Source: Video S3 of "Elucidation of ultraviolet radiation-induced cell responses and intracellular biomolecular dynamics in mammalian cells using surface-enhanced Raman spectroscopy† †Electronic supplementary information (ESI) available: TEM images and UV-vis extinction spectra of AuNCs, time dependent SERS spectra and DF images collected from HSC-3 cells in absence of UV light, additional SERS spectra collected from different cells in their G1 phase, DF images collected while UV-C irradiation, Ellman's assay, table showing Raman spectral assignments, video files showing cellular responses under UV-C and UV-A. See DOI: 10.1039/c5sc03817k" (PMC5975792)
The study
The authors load cultured human cancer (HSC-3, oral squamous carcinoma) and non-cancerous (HaCaT, keratinocyte) cells with gold nanocubes, expose them to UV light, and follow them live by Raman spectroscopy and dark-field microscopy.

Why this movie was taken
It is probably the long-wave UV-A condition (365 nm, continuous), to be compared with UV-C (254 nm) and no-UV movies; which of the three this file is remains somewhat unsure. HSC-3 cells, synchronized in G1 by serum starvation and then released, contain ~37 nm gold nanocubes carrying PEG, RGD and a nuclear localization peptide. Single dark-field view: the bright red spots are light scattered by nanocubes, not a fluorescent label. The border axes appear to be stage coordinates and can shift between frames. Scale bar 20 µm. The last frame is stamped 80 min; the first shown has no time stamp, and the frame interval is not stated.

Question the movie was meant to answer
How do the cells and the nanocubes inside them behave over time under this light condition?

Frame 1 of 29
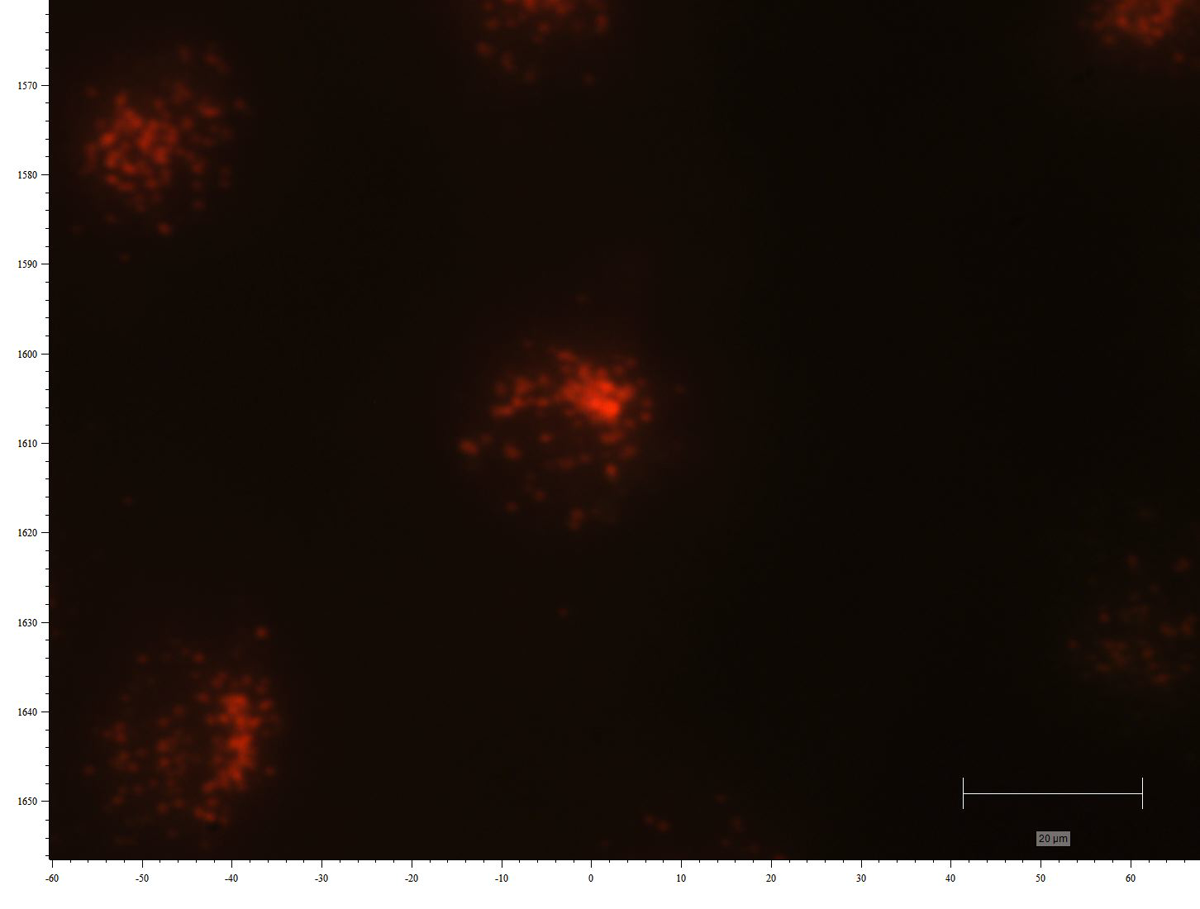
These HSC-3 carcinoma cells have already taken up the gold nanocubes and packed them into many separate intracellular stores, so the cubes can report on both the cell interior's organization and its chemistry. The RGD peptide binds integrins and promotes endocytosis; late endosomes and lysosomes are then normally hauled along microtubules toward the cell centre by dynein [PMC7737607], while the nuclear localization peptide is meant to bring the gold to the nucleus. Each spot is probably a cluster of cubes in an endosome or lysosome, since 37 nm particles are far below optical resolution.

At this first time point, the central cell holds a dense cluster to one side with scattered spots across the rest of a roughly 20 µm territory. Its lower-left neighbour concentrates spots in a band along the flank facing it but scatters about half of its gold elsewhere, while the upper-left cell has a broad, rounded core fringed by looser spots. The one-sided clusters fit gathering beside the nucleus near the microtubule-organizing centre, but neither nuclei nor cell borders are visible, so nuclear entry cannot be judged.

The experiment tests whether light stress changes this arrangement. UV-A acts largely through photosensitizers and reactive oxygen species, whereas UV-C damages DNA directly. The cells sit apart, with their gold confined to compact territories and little between them, so nothing yet suggests cell break-up.

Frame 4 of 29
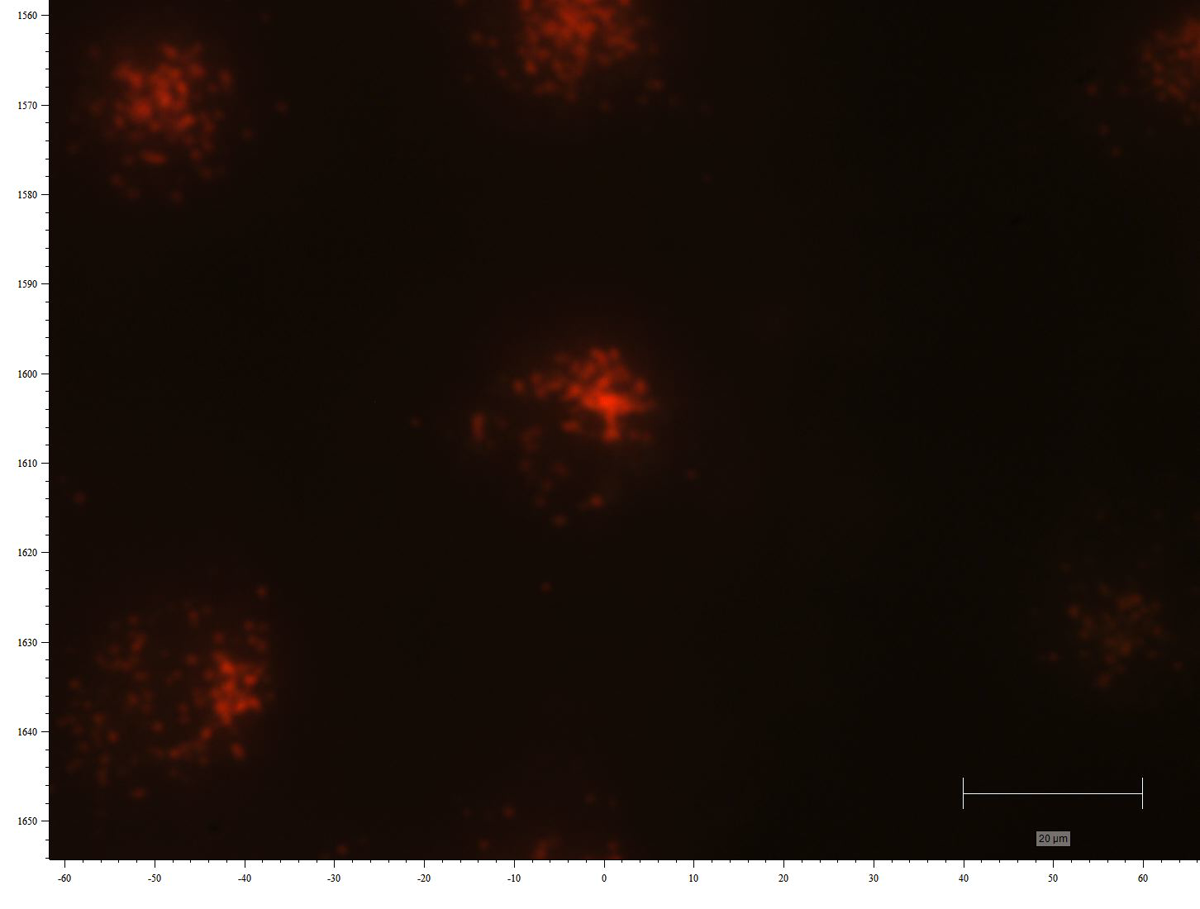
The cells keep their gold in living-looking, organized endosomal stores: individual spots rearrange while each cell's overall pattern holds. In the central cell, the one-sided cluster persists but changes outline, and the stores on its far side have become fewer and fainter, though some may simply have left the focal plane. This fits a pericentriolar pool where dynein- and kinesin-driven vesicles keep exchanging. Below that cluster, a sparse area roughly 10 µm wide is ringed by spots; it is probably the nucleus excluding vesicles, which would argue against massive nuclear loading.

The lower-left cell's band is now a rounder cluster, a change comparable to its ordinary shuffling. Most neighbours have shifted in the same rotational sense around the central cell, so slight sample movement may explain much of what looks like migration.

The clock's 0 min falls after frame 1, so frame 1 should not be taken as the start of exposure. No break-up or consistent light response is visible.

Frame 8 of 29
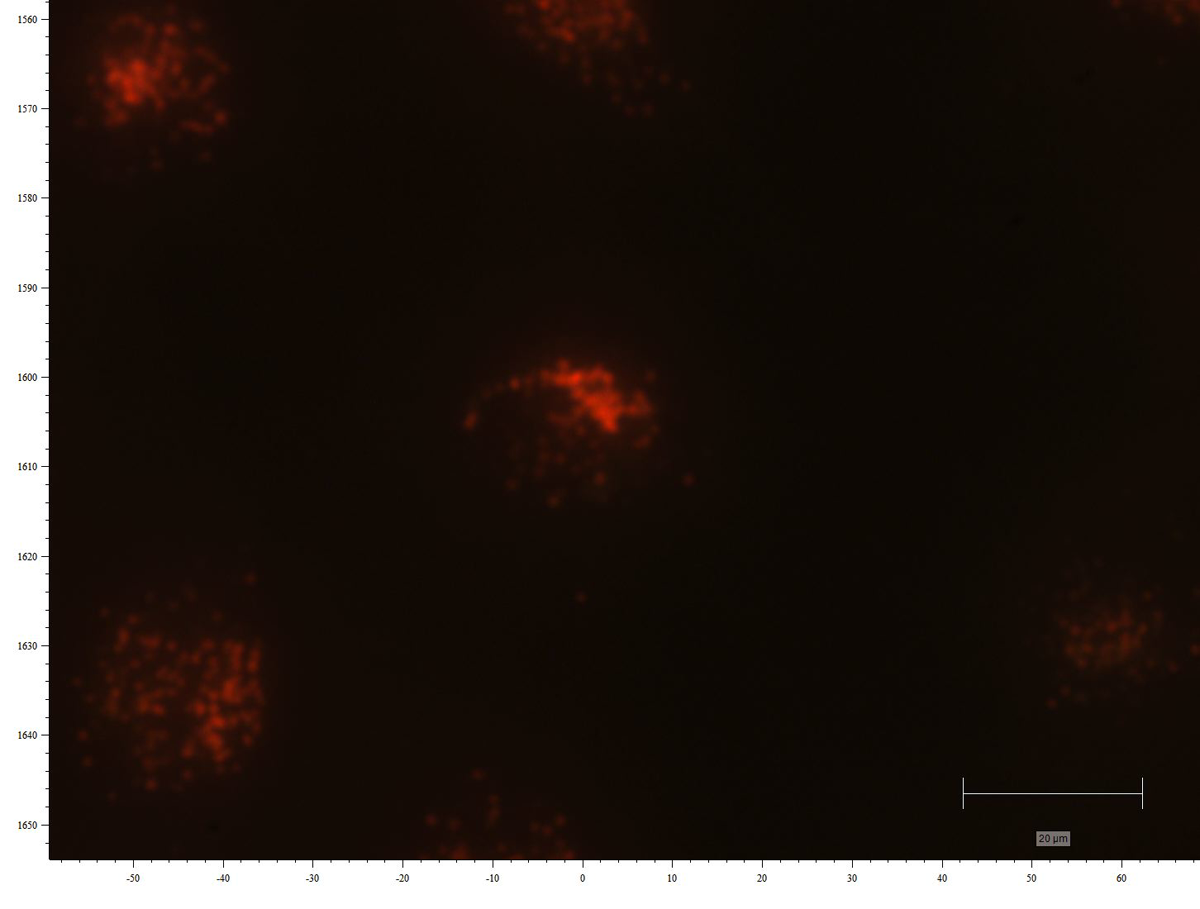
The cells are still sorting their gold-filled vesicles, and each does so in its own way, which argues against a shared light response or collapse. The clock reads 10 min partway through this interval. In the central cell, the looser stores on the outer flank have become a thin curved file joined to the dense cluster. This took shape progressively over the last few frames, probably as motors pulled vesicles along microtubules or a curved surface such as the nuclear envelope constrained them. Faint spots now lie across part of the area I called the nucleus, so that identification is less secure; these vesicles may sit above or below it.

The upper-left cell gathers a tighter cluster as the lower-left cell's cluster loosens into a more even spread. Vesicle exchange, cell turning or focus could contribute. The upper-right cell has largely left the view while the bottom cell shows more of itself along the edge, with little displacement of the central cell, so uniform sample drift cannot explain everything and some crawling is likely.

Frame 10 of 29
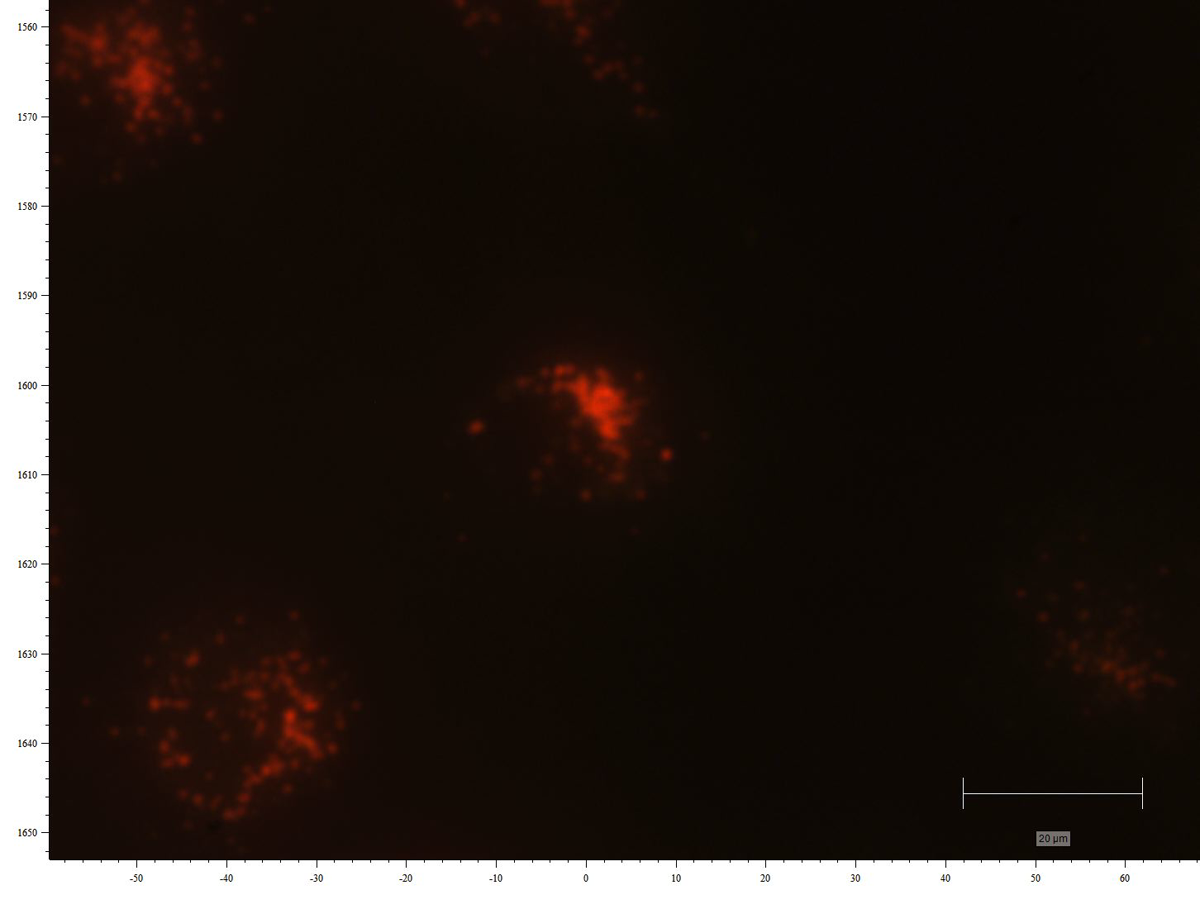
The cells keep reorganizing their vesicle stores, and the lower-left cell changes most. Its fairly even spread first gathers on the side facing the central cell, then opens into a ragged rim around a sparse interior, while its leading flank advances roughly 10 µm, mostly in the last step. A nucleus pushing vesicles aside would produce such a pattern, but so would a focus change. Crawling or turning of the cell could carry the stores along; sample shift may add to this, since the bottom cell leaves the view and the top cell nearly does.

In the central cell, the curved file has come apart: its middle empties, leaving one bright store stranded at its far end, while the dense cluster persists. The file was therefore a transient alignment rather than a lasting structure. The gap again resembles a vesicle-poor nucleus, though that remains unproven. The right-hand cell's stores look fainter and more spread out, possibly through defocus. Without a common direction of change, no light-induced collapse is evident.

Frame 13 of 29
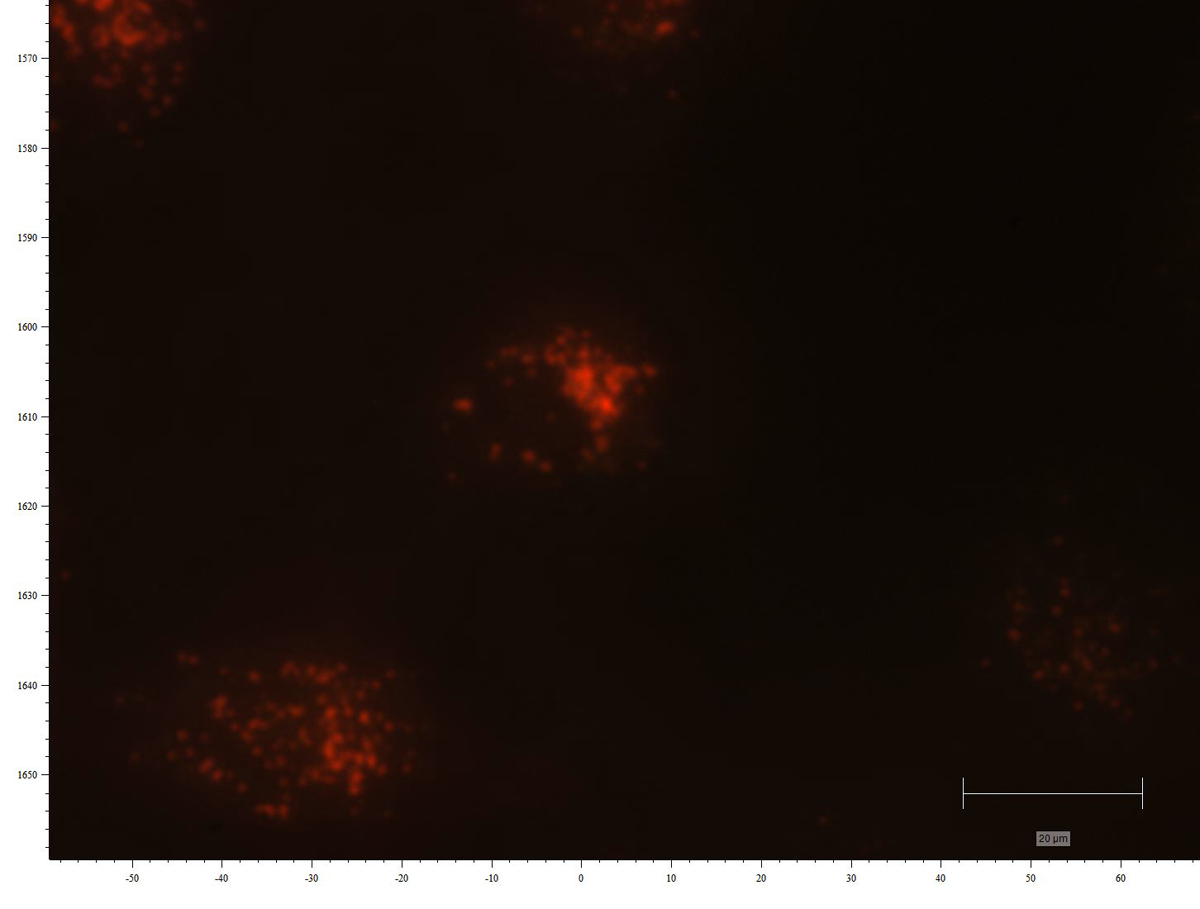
The cells still transport and rearrange their gold-filled vesicles past the 30 min mark, which falls just before the last step here, and none shows collapse or break-up. In the central cell, the dense cluster and the bright store stranded opposite it persist. Vesicles now line both flanks between them, enclosing a sparse oval roughly 10–15 µm across. That again fits a nucleus displacing vesicles, and makes heavy nuclear gold loading less likely there, although no nuclear marker confirms it.

The lower-left cell keeps a vesicle-poor interior through the 30 min frame: its ragged rim first becomes a clear ring, with a denser side facing the central cell, then a thick crescent around a sparse oval on the outer side. Such persistence favours a nucleus over a chance gap. Only in the final step do vesicles fill the interior, as the territory goes from roughly round to broad and flattened (from about 24 to 16 µm tall); the stage coordinates jump then too, so refocusing may contribute. This cell shifts about 10 µm relative to the central one and comes nearer the right-hand cell, suggesting crawling or a shape change. The upper-left cell's cluster only loosens and regathers.

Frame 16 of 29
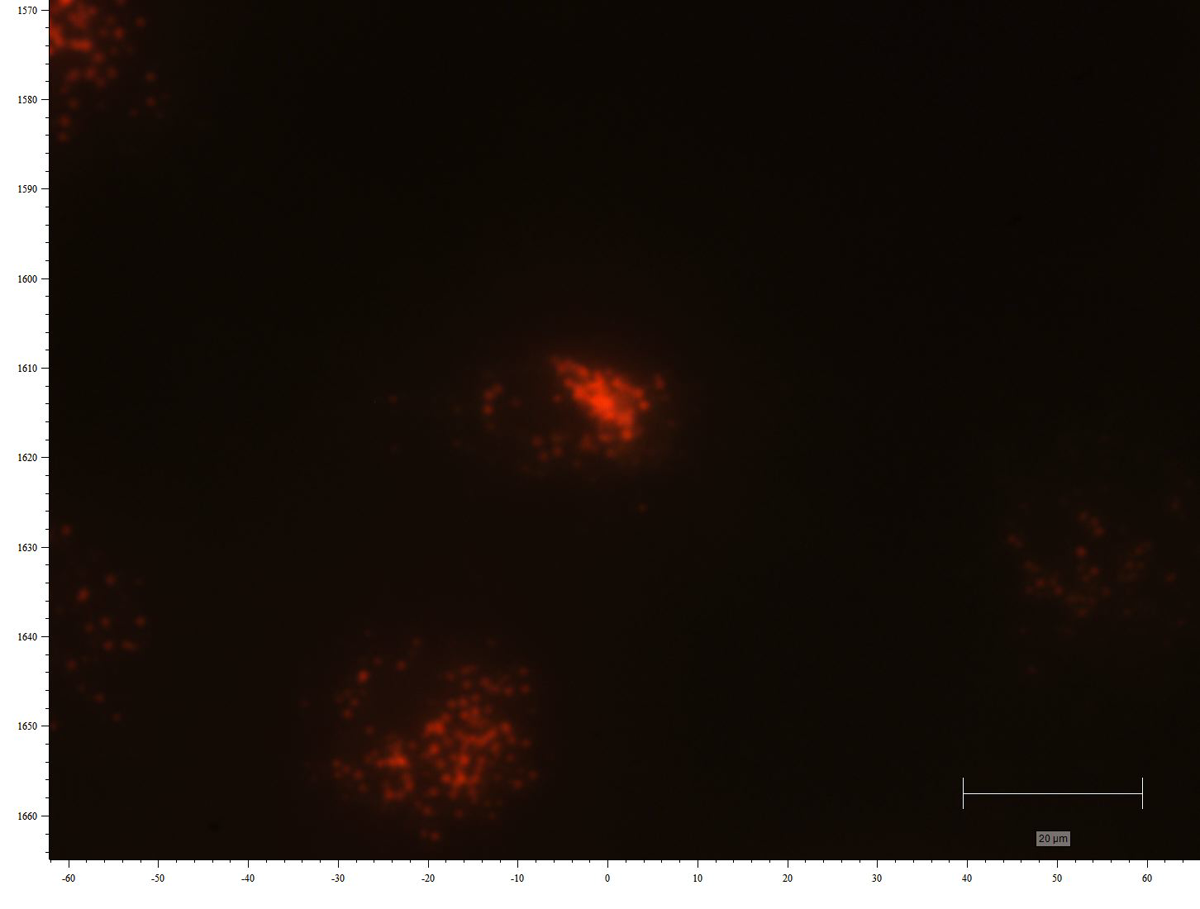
The cells keep redistributing vesicles while changing shape, most of it in the last step here, and none breaks up. The lower-left cell again shows a vesicle-poor region: it appears on the outer side as stores gather opposite, then lies toward the upper flank once the broad territory has become compact and roundish. A nucleus repositioned as the cell turns or contracts could explain this, though a tilted focal plane could too. Rounding might also signal stress or approaching mitosis, but one cell is not enough to decide.

The central cell draws its dense pool into an oblique, sharp-edged wedge, as if its vesicles lined up against a barrier, probably the nuclear envelope. Its long-lived outlying store is replaced by a small arc of separate spots.

The lower-left cell ends about 14 µm further sideways relative to the central cell, after a brief retreat and then a jump of some 17 µm. The neighbours' shifts have a partly rotational pattern, but rigid turning cannot be the whole cause: the lower-left and right-hand cells come closer, from about 87 to 74 µm. The jump is also large for crawling in one ordinary step of about 3 min, so a gap in the stored sequence, or displacement of loosely attached cells, may lie behind it. Another cell enters from the left.

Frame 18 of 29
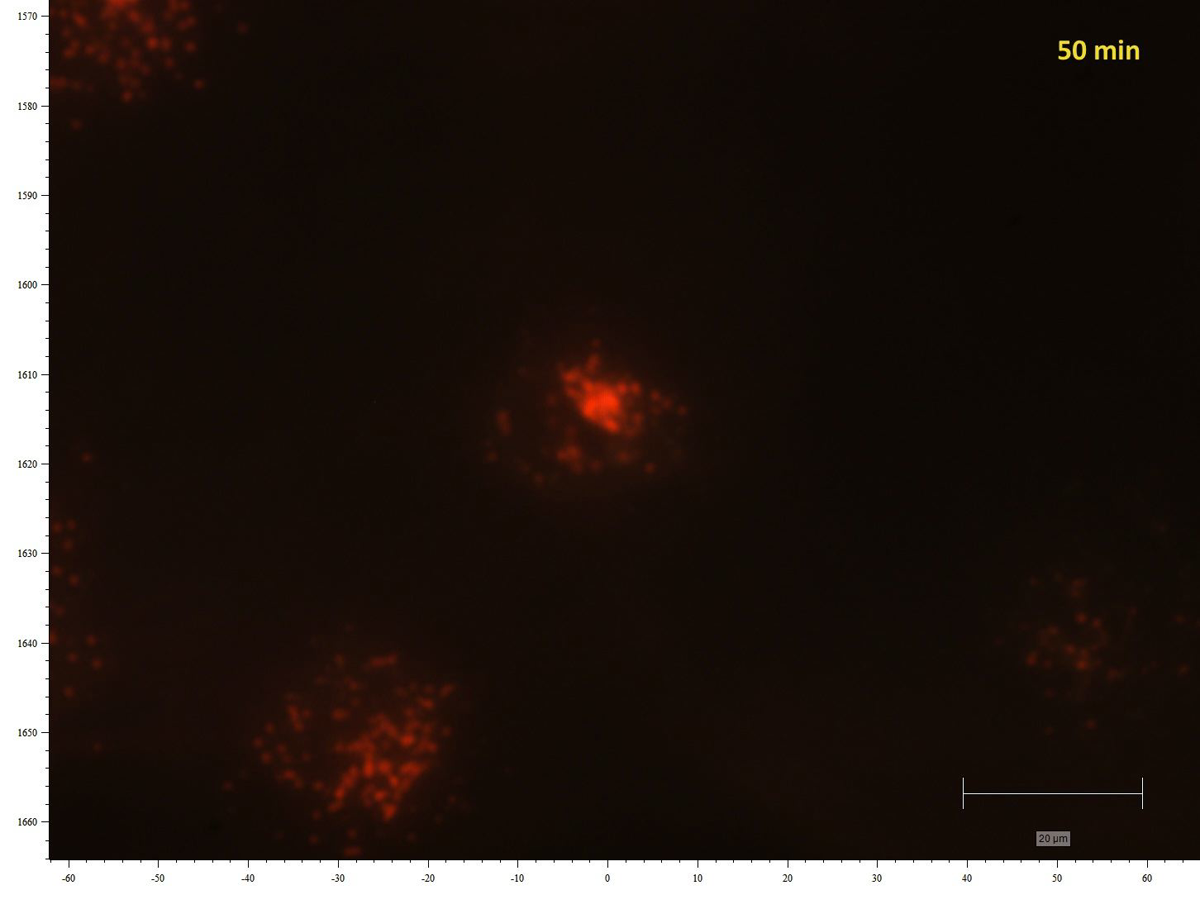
At 50 min the cells are still shuffling gold-filled vesicles without losing their stores. In the central cell, the oblique wedge first becomes hooked, then appears as a compact core beside a sparse oval bordered by looser spots. This fits dynein-driven gathering near the cell centre as other vesicles stay peripheral, although focus or cell tilt could alter the outline. The sparse oval again suggests a nucleus excluding vesicles.

The lower-left cell's vesicle-poor patch partly fills, while its stores concentrate along a straighter flank facing away from it. It keeps a similar footprint and shows no division, so the rounding I noted has not progressed, and stress or mitosis gains no support.

Relative to the central cell, the lower-left cell goes back by about 10 µm, and the right-hand and left-edge cells shift in the same rotational sense. Turning of the sample is not enough, because the lower-left and right-hand cells move apart again, from about 74 to 81 µm. All these spacings return to values between those of frames 14 and 16, and the central pool resembles frames 11 and 16 more than frame 17. The frame may therefore sit out of time order, so I would not read this reversal as cells retreating. No shared light response is evident.

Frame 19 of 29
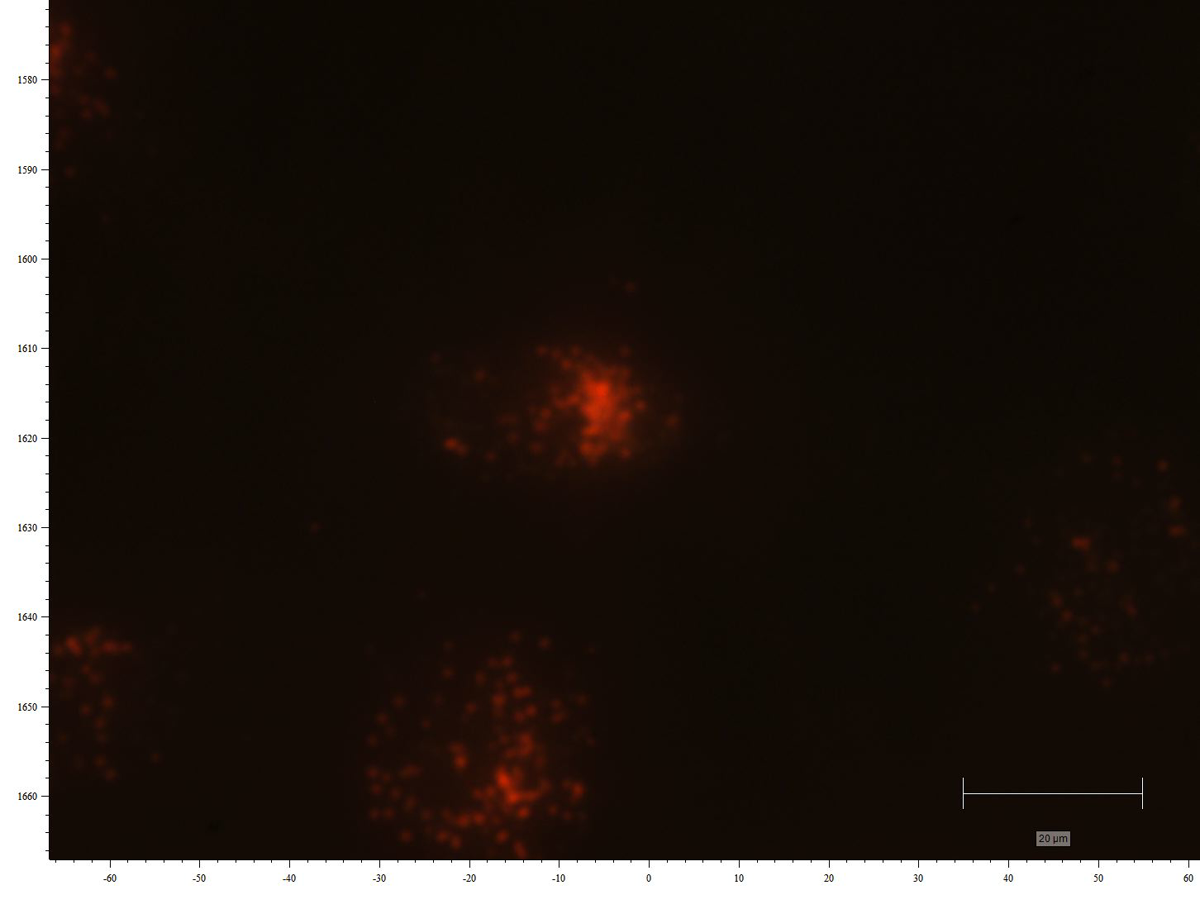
The cells are still rearranging their gold stores without releasing them. In the central cell, the compact core gives way to a broader band, with scattered vesicles trailing away on one side to a small bright store near the far margin; a similar trail was already present at frame 17. The vesicle-poor area now lies between the band and that store, instead of below the core. The nucleus and pericentriolar pool may have turned together, or vesicles may have spread along microtubules, but the whole field is blurrier here, so refocusing could produce part of the loosening.

The lower-left cell's dense flank opens into separate stores across a rounded territory, with a loose file of brighter ones running through it. It shows no constriction or fragmentation, so neither division nor death is supported.

Relative to the central cell, the lower-left cell shifts about 16 µm, and the right-hand and left-edge cells move in the same rotational sense. It also comes nearer to both, to about 40 µm from the central cell and 73 µm from the right-hand one, so rigid turning does not explain the step. Both spacings nearly match those at frame 17, so the swing largely undoes the odd 50 min frame rather than showing a fresh burst of movement. No common light response is apparent.

